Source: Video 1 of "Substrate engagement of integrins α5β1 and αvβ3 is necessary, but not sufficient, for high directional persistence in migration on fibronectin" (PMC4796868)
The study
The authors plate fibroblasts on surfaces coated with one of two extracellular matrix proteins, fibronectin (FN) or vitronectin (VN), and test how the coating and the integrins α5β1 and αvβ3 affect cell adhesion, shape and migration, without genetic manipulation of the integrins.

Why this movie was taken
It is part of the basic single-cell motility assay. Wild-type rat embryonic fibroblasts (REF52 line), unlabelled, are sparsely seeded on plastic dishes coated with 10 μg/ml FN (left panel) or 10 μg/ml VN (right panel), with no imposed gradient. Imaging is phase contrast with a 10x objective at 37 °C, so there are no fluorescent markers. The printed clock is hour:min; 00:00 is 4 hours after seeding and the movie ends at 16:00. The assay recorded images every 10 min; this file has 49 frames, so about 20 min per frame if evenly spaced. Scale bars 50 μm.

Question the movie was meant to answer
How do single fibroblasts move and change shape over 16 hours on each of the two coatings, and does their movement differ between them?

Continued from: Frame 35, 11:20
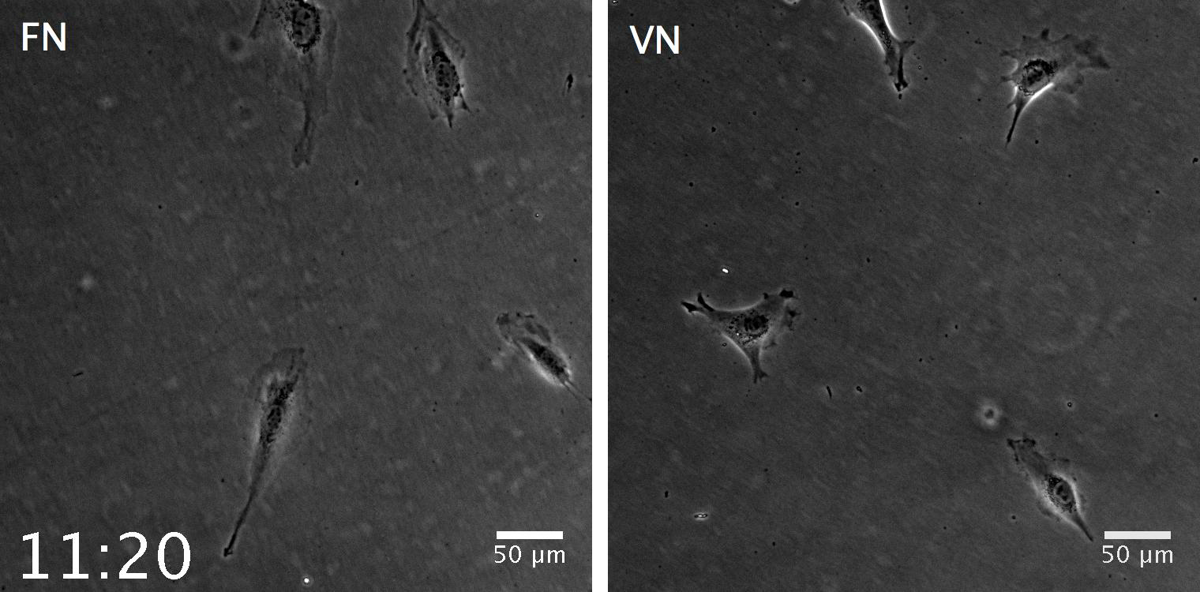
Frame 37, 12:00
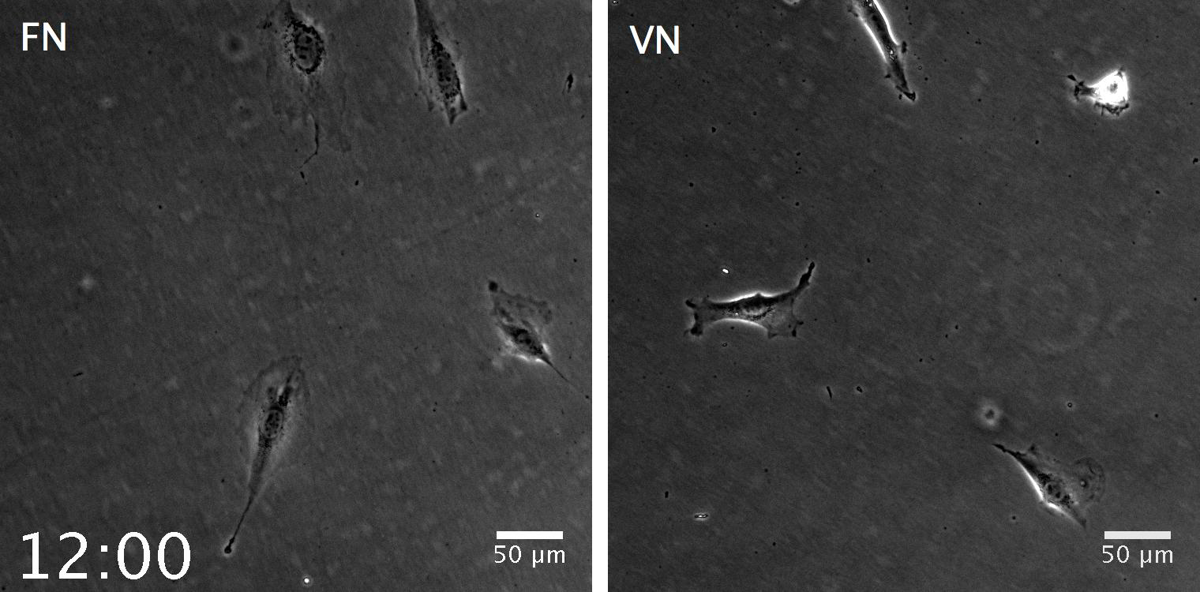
Contraction dominates one VN fibroblast, and it again follows rear release. The cell near the top edge on the right rounds into a tall, phase-bright body by 11:40, with that body some 50 μm further toward its former front and a tail drawn out behind. By 12:00 the tail has given way to a short ruffled process while the body shifts only about 20 μm more. Mitotic rounding is an alternative, but its persistent ruffles and earlier VN rounding without division favour contraction.

The left VN cell loses about 35 μm of one arm, mostly after 11:40, and straightens between its remaining anchorages, so two fronts still oppose each other. The lower right cell narrows its lamella-bearing end and fans a new lamella from its flank, changing polarity in place.

On FN, the right-edge cell advances its body about 25 μm, trailing a thin tail, and the uppermost cell's body follows its process by about 20 μm. The right-hand cell narrows without its rear advancing, and the central cell stays paused, its foot shrinking to a knob.

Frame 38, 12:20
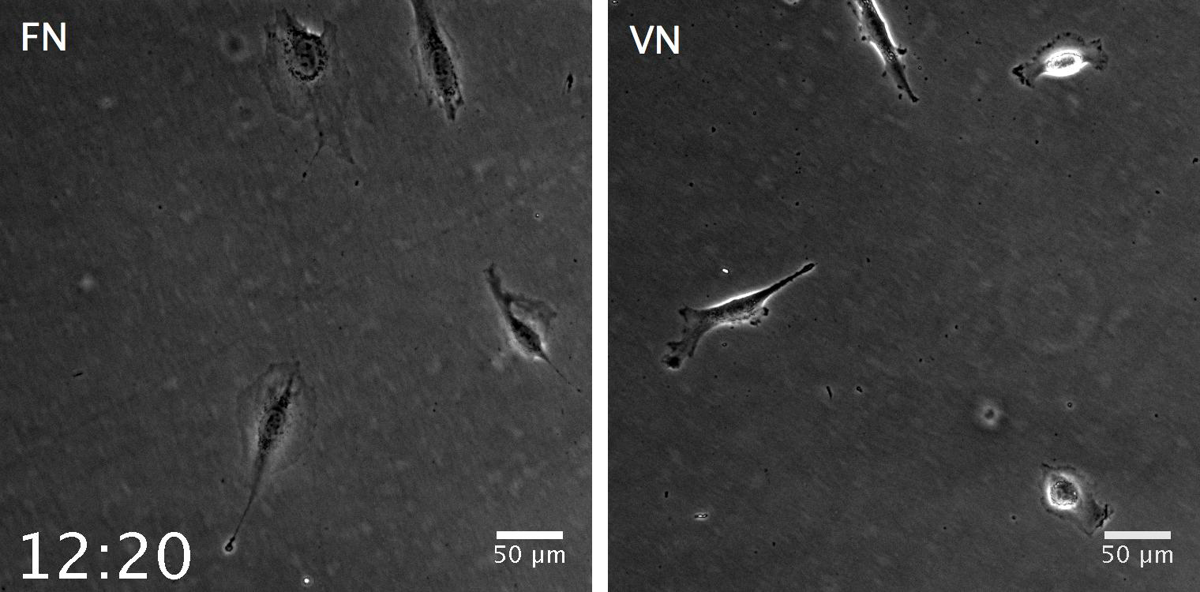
On VN, rounding proves to be a reversible step in changing polarity. The cell near the top edge on the right flattens again without dividing and moves its body about 45 μm toward the ruffled process that had replaced its tail, now with lamella at both ends. This further weakens the mitotic reading; probably that process gained enough anchorage to pull the body over, while the opposite margin resumed protruding. The lower right cell does the reverse: it loses its newly fanned flank lamella, pulls in its pointed arm by about 40 μm and rounds nearly in place, keeping one ruffled corner. The left cell withdraws its extra lamella, advances its broad end by about 30 μm and shifts its body some 15 μm that way, drawing its still-anchored opposite arm into a likely tail.

On FN, the right-edge cell extends its leading process about 15 μm and draws in its tail slightly, with little body movement. The uppermost cell spreads a thin lamella, while the central cell remains paused with its knobbed tip anchored.

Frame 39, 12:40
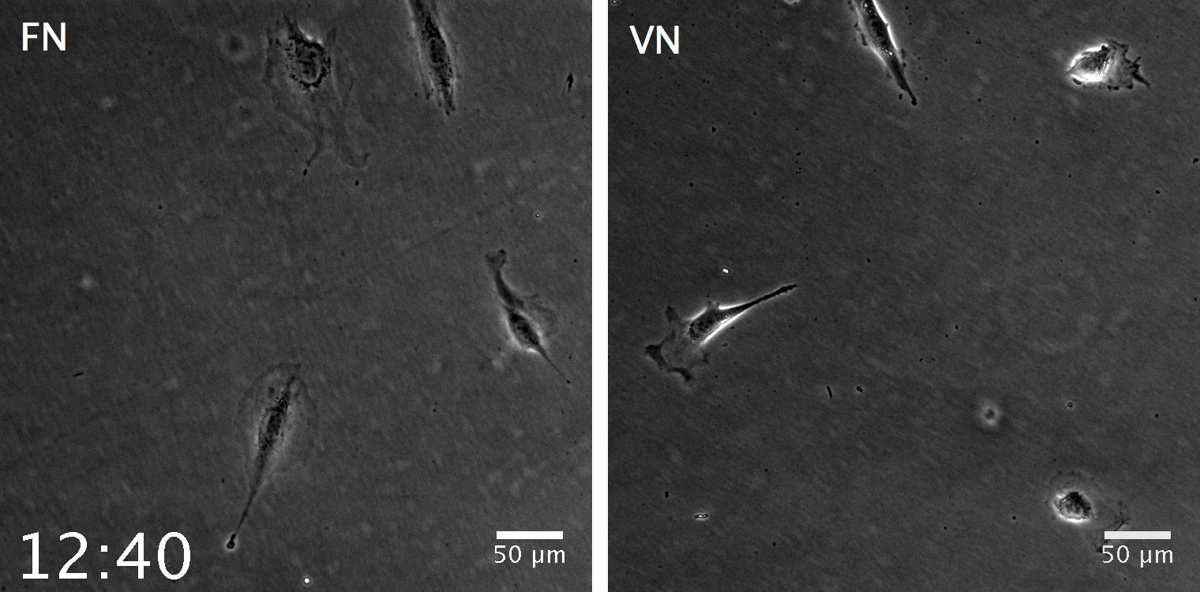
On VN, all three freely placed cells resolve opposing margins into a single front, and each body follows within 20 minutes. The left cell shows the fullest cycle: its broad end fans out about 20 μm further, its body follows by a similar distance, and its thin arm pulls in by about 20 μm. This confirms that arm as a tail, its bright, straight edges suggesting tension as adhesions probably yield.

The cell near the top edge on the right loses one of its two lamella-bearing ends, about 40 μm, while the other fans into a ruffled, pointed margin roughly 35 μm further out and the body shifts about 20 μm that way. The lower right cell spreads a very thin lamella from its surviving ruffled corner and moves about 12 μm toward it. Given earlier reversals, these fronts may not last.

On FN, the right-edge cell matches a 10-15 μm advance of its widening foot with similar tail retraction. The uppermost cell's lamella splits more clearly into two branches whose tips hardly advance, while its body creeps about 5 μm. The central cell stays paused.

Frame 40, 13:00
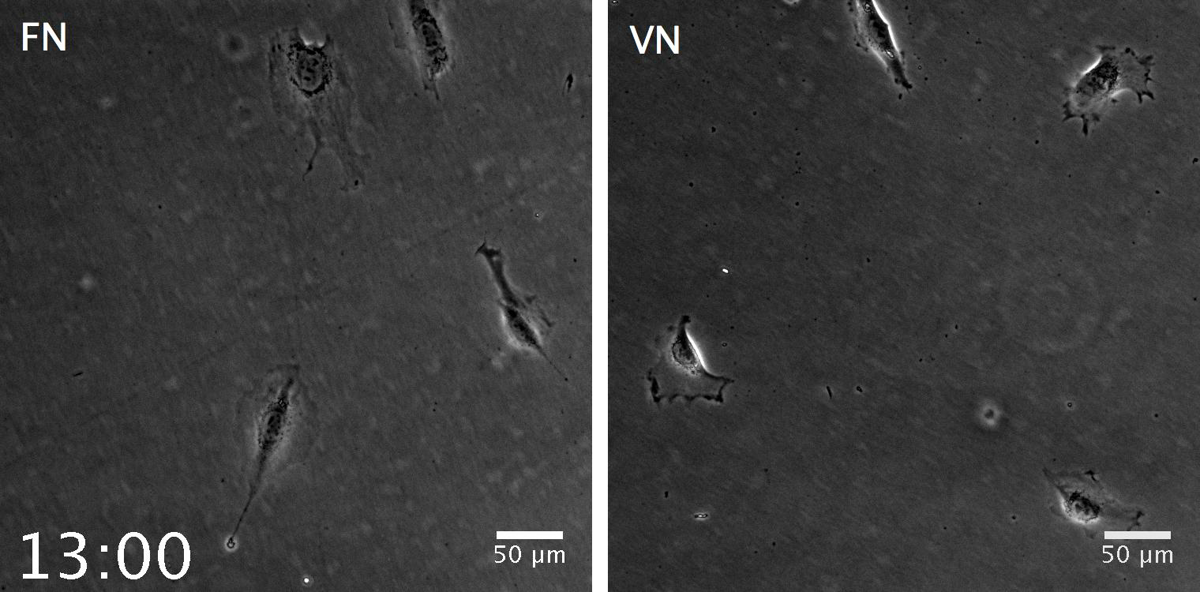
On VN, rear release again turns tension into travel, this time in the left cell. Its taut arm, which still reached far out at 12:40, is drawn in by about 80 μm. This fits the tail reading, its adhesions probably having failed under contraction. The body moves about 25-30 μm and the front turns as it fans into a broad lamella with a scalloped, ruffled margin, probably bowed inward between anchorages. A bright concave edge and a short ruffled process remain at the back.

The other two freely placed VN cells weaken their single fronts, as earlier reversals suggested. The upper right cell flattens and spreads lamella on the side opposite its ruffled margin, and the lower right cell raises a new lamella opposite its thin front. Both bodies move only about 5-15 μm.

On FN, the right-hand cell draws in its rear by about 15 μm, the uppermost cell lengthens one branch similarly, and the right-edge cell's foot gains about 10 μm. The central cell remains paused.

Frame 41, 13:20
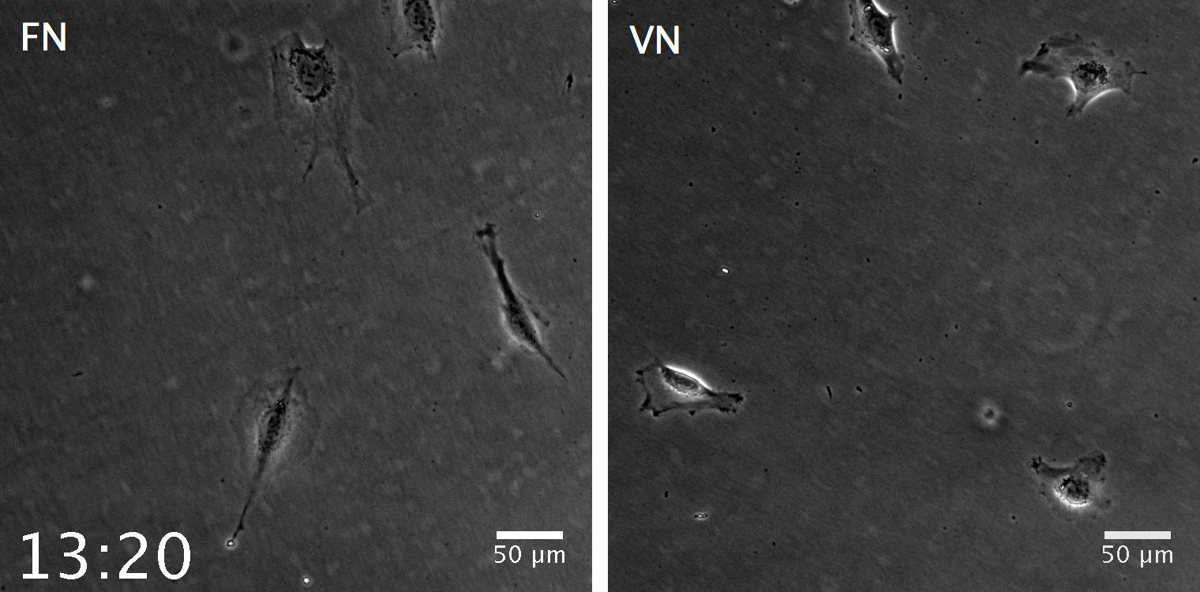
The left VN cell converts its rear release into a broad, sideways-spread front: the process left at its back is pulled in by about 35 μm and the body moves about 25 μm the way its turned front already faced at 13:00, well off the axis of the arm it had just released. Direction is thus set by the surviving front, not simply by recoil from the tail. Its smooth, bright rear edge suggests contractile tension, but ruffles now gather at the two outer corners while the margin between them advances only about 10 μm, so the front could yet split.

The lower right VN cell reverses again. Its thin front disappears, the opposite lamella grows two ruffled corners, and the body shifts about 15 μm toward them. The upper right cell likewise fans a lamella about 35 μm out on its newly protruding side, but its body hardly follows.

On FN, the right-hand cell draws in its rear by about 30 μm as its body advances some 15-20 μm. The right-edge cell's foot gains about 15 μm against a fixed tail, and the uppermost cell's branch gains about 20 μm; both mainly stretch. The central cell stays paused.

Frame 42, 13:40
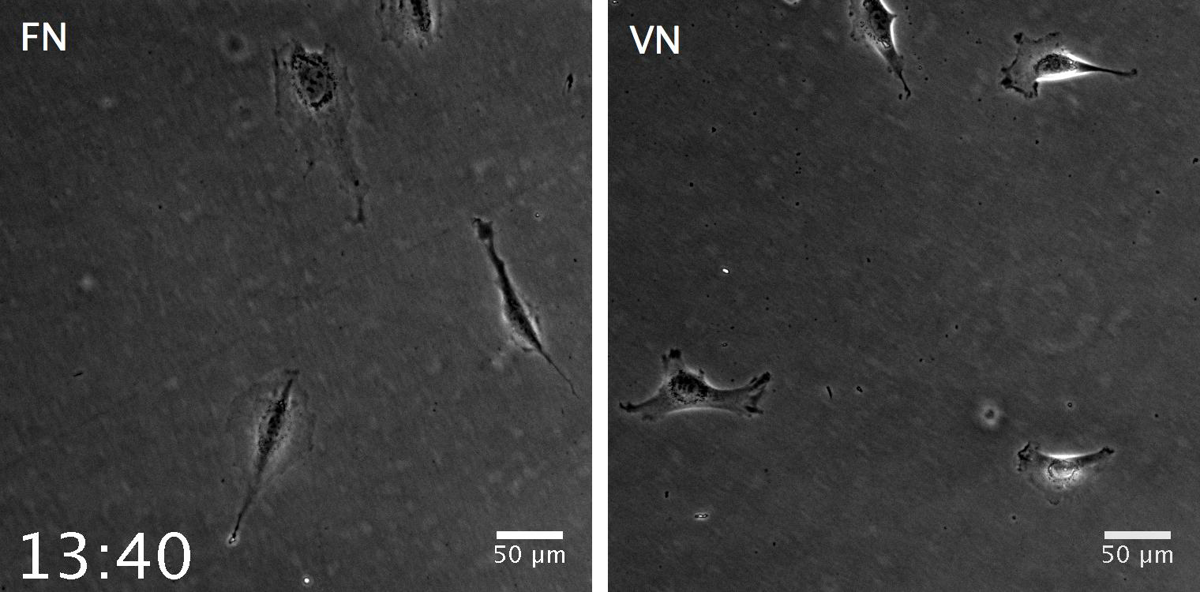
On VN, two cells lose a shared front because its corners pull apart, the split I thought possible at 13:20 for the left cell. In that cell the corners become opposing arms about 15-20 μm further out, one forked, while the margin between them draws into a smooth concave edge, probably under contractile tension. The former rear raises a new ruffled process and the body hardly moves. The lower right cell's body still moves about 15-20 μm toward its two corners, but these spread apart too, leaving a taut bright edge between them and a thin lamella behind.

The upper right cell instead becomes polarised: one side collapses to a thin tail whose tip stays anchored, and the body moves about 25 μm toward the broad ruffled side, stretching that tail.

On FN, the uppermost cell loses its shorter branch while the longer gains about 10 μm. The right-hand cell moves further out of view, the right-edge cell lengthens slightly at both ends, and the central cell stays paused.

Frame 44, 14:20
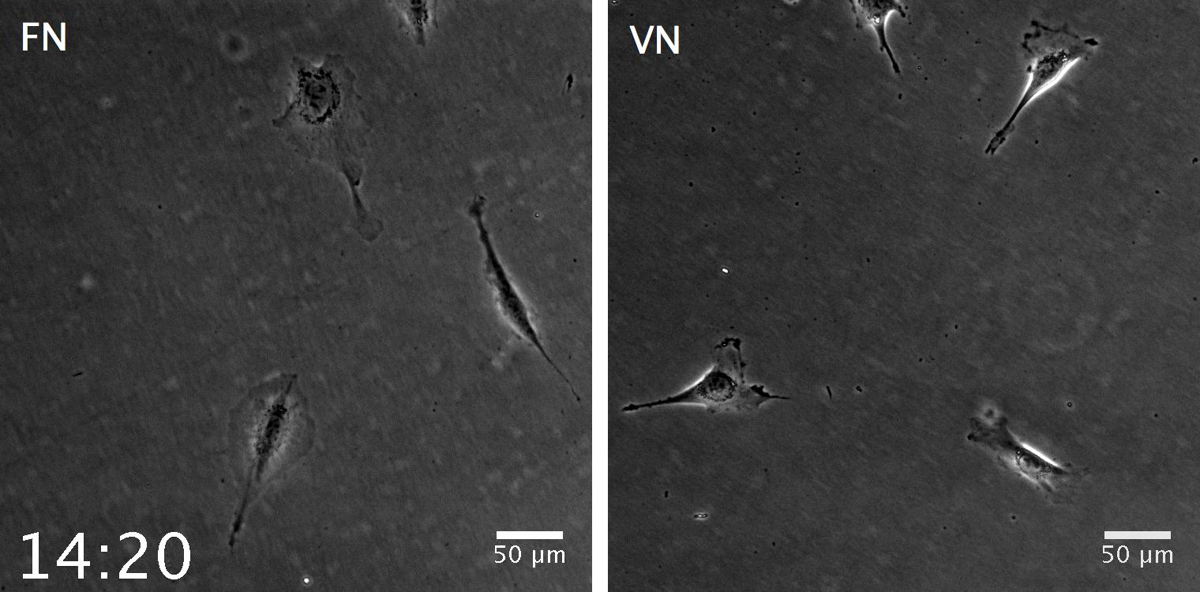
On VN, polarity is rebuilt from competing corners of the same cell. The upper right fibroblast lets go of its anchored tail first, losing about 40 μm by 14:00, and its body moves about 15-20 μm toward the old front, so rear release again yields some travel. The gain does not last. One corner of that front draws out into a slender, split-ended process, while ruffled lamella gathers on the opposite side and the body shifts back about 15 μm toward it by 14:20, probably making the former corner the new tail. A released rear thus moves this cell, but a front that fails to hold cancels the step.

The lower right cell settles the split seen at 13:40: one corner becomes the leading end, the other is lost, and the body follows by about 25-30 μm. The left cell loses its short ruffled process, then raises another as its body moves about 20 μm away from one arm, pulling it thin and taut.

On FN, the uppermost cell's process fans out at its tip as its rear margin pulls in, with the body following by about 10 μm. The right-edge cell's foot gains some 15 μm while its tail holds. The central cell loses its knob but stays paused.

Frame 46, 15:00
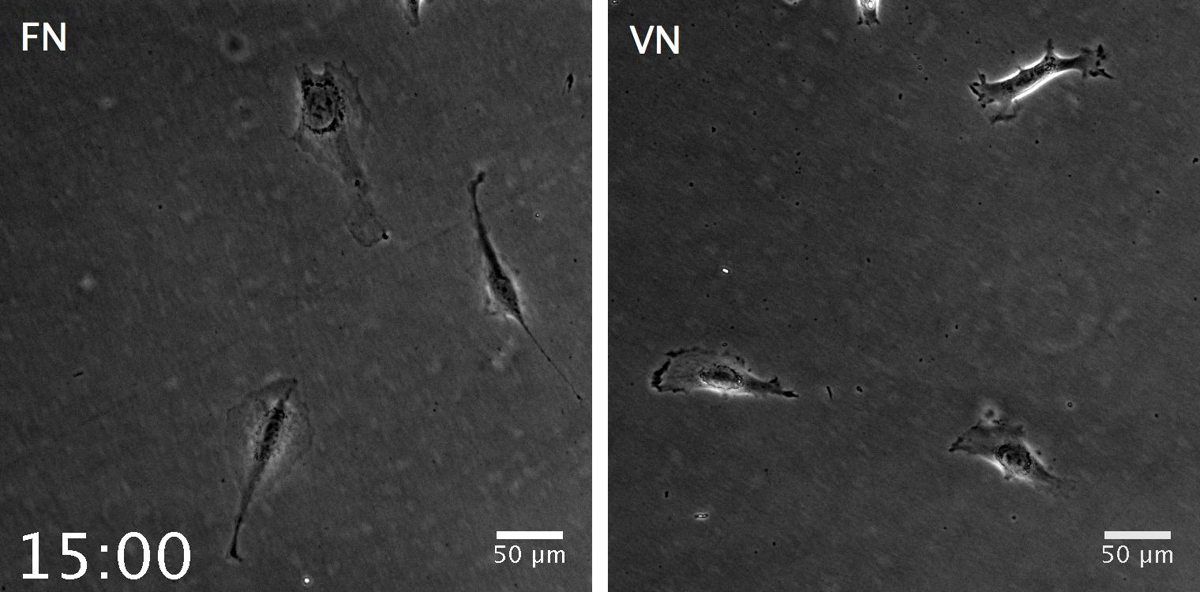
On VN, former tails regain protrusive activity, so being a rear is temporary there. The left cell withdraws about 30 μm of its taut arm by 14:40 while ruffled lamella spreads around the body. By 15:00 a broad front faces the same way the arm had pointed, and the opposite end narrows into a likely tail, with little body travel. The upper right cell shortens its slender process and loses the lamella I expected it to follow. The remaining stub broadens, and the cell then stretches to about 105 μm with ruffles at both ends. Perhaps release of tension let those margins protrude again. The lower right cell's ruffled end gains about 12 μm and its body follows similarly; the uppermost cell pulls in about 35-40 μm of tail, mostly by 14:40, and nearly leaves view.

On FN, the central cell's long pause eases: its tip gains about 12 μm and re-forms a small foot. The right-edge cell's foot gains nearly 20 μm, its body following by about 10 μm against a fixed tail. The uppermost cell's body also advances about 10 μm as its process widens.

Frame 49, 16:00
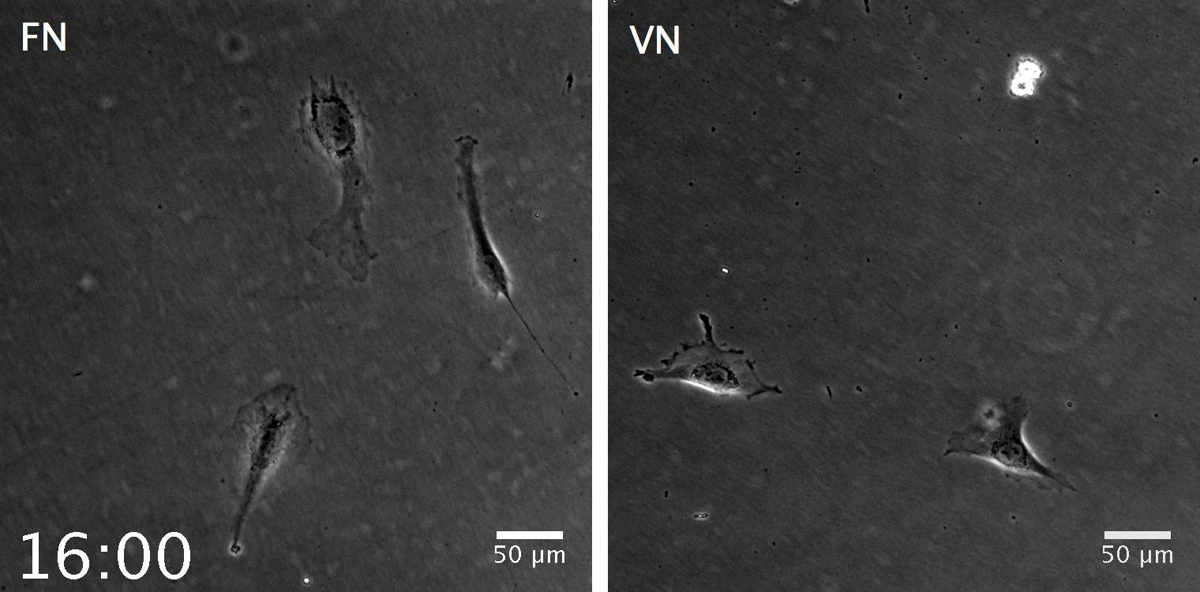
The upper right VN fibroblast leaves the migration cycle to divide. Its two-ended spindle collapses by 15:20 into a bright, rounded body with ruffled remnants, becomes a smooth sphere by 15:40, and is two touching round cells by 16:00. In other cells, mitotic entry disassembles focal adhesions and stiffens the cortex (PMC7423972); that probably happened here. The 15:00 spindle was its last migratory shape, and nothing in it yet showed that division was near. The rounding at 11:40-12:00 kept ruffles and reversed, so that one remains contractile.

The other VN cells again split their fronts: the left one turns its broad lamella into three arms, and the lower right grows two corners against a lengthening tail, with bodies almost stationary.

On FN, the right-edge cell's foot gains about 30 μm and its body about 20 μm against a fixed tail. The uppermost cell's process gains about 30 μm and fans out, its body following by about 20 μm. The central cell's tip shrinks back to a knob as its rear lamella broadens and its body creeps up by about 5 μm. In these few cells, those on FN keep their axes while those on VN repolarise repeatedly.

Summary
Fibroblasts travel when actin-driven protrusion, integrin anchorage, contraction and rear release share one axis. At 00:00, FN cells were already elongated, while VN cells were round with thin skirts.

On FN, processes ran well ahead of bodies by 05:00. The right-hand cell moved about 195 μm by 11:20 and later left view. The central cell moved about 140 μm along one axis: its tip stopped advancing after 10:40, but its body crept on at about 10 μm/h until 12:00, stalled until about 14:00, then resumed more slowly.

On VN, cells elongated from 01:20-03:00 but often rounded up or swapped ends. Rear release moved bodies in steps, most clearly at 07:40-08:00, and corners of one front became rival arms at 13:40. The left cell ended only about 25 μm from its start despite excursions of about 50 μm or more, and the lower right about 55 μm. The original upper right cell left the field by 09:00, later partly re-entering. Its original upper central neighbour rounded from 15:20 and divided by 16:00.

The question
Largely answered for these few cells. On FN, fibroblasts kept elongated shapes and one direction through pauses (00:00, 07:20, 16:00). On VN, they moved between rounded, spindle and multi-armed shapes, repeatedly changing direction (07:20, 11:20, 13:00, 16:00). The difference is persistence: from hourly body positions, net distance was 0.95-0.98 of path length in four FN cells and 0.08-0.46 in four VN cells. VN cells were not clearly slower (about 14-24 μm/h, against 9-22 μm/h on FN), so their small net displacement reflects turning. Two FN tracks lasted only about 4.5 hours, and VN shape changes blur body position. The movie cannot assign the difference to α5β1 or αvβ3. Later work found that these fibroblasts bind FN mainly through α5β1, and that high persistence on FN needs both integrins and FN's heparin-binding domain (PMC5473823). Many tracked cells with selective integrin blockade would be needed here.

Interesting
The central FN cell's tip ran past its foot and out of view by 09:20, fell back at least 30 μm by 10:40, then stayed within about 15 μm of that place until 16:00 while its body drew about 40 μm closer. An old anchorage may have outlived a newer one. I am confident of the positions, less of the cause; paxillin imaging with photobleaching recovery would measure adhesion turnover.

Rear release on VN moved bodies abruptly (08:00, 09:00), but at 14:00 the step of 15-20 μm was largely undone by 14:20. Stored tension probably gives lasting travel only when the front holds. I am moderately sure; laser-severing tails during traction force microscopy, with and without myosin inhibition, would test it.

Former VN tails often resumed ruffling after shortening (10:00, 15:00). Tension may suppress protrusion there, so its loss could permit reversal. This is a guess, since some ends ruffled before release. A Rac biosensor combined with tail cutting or restretching could establish the order.

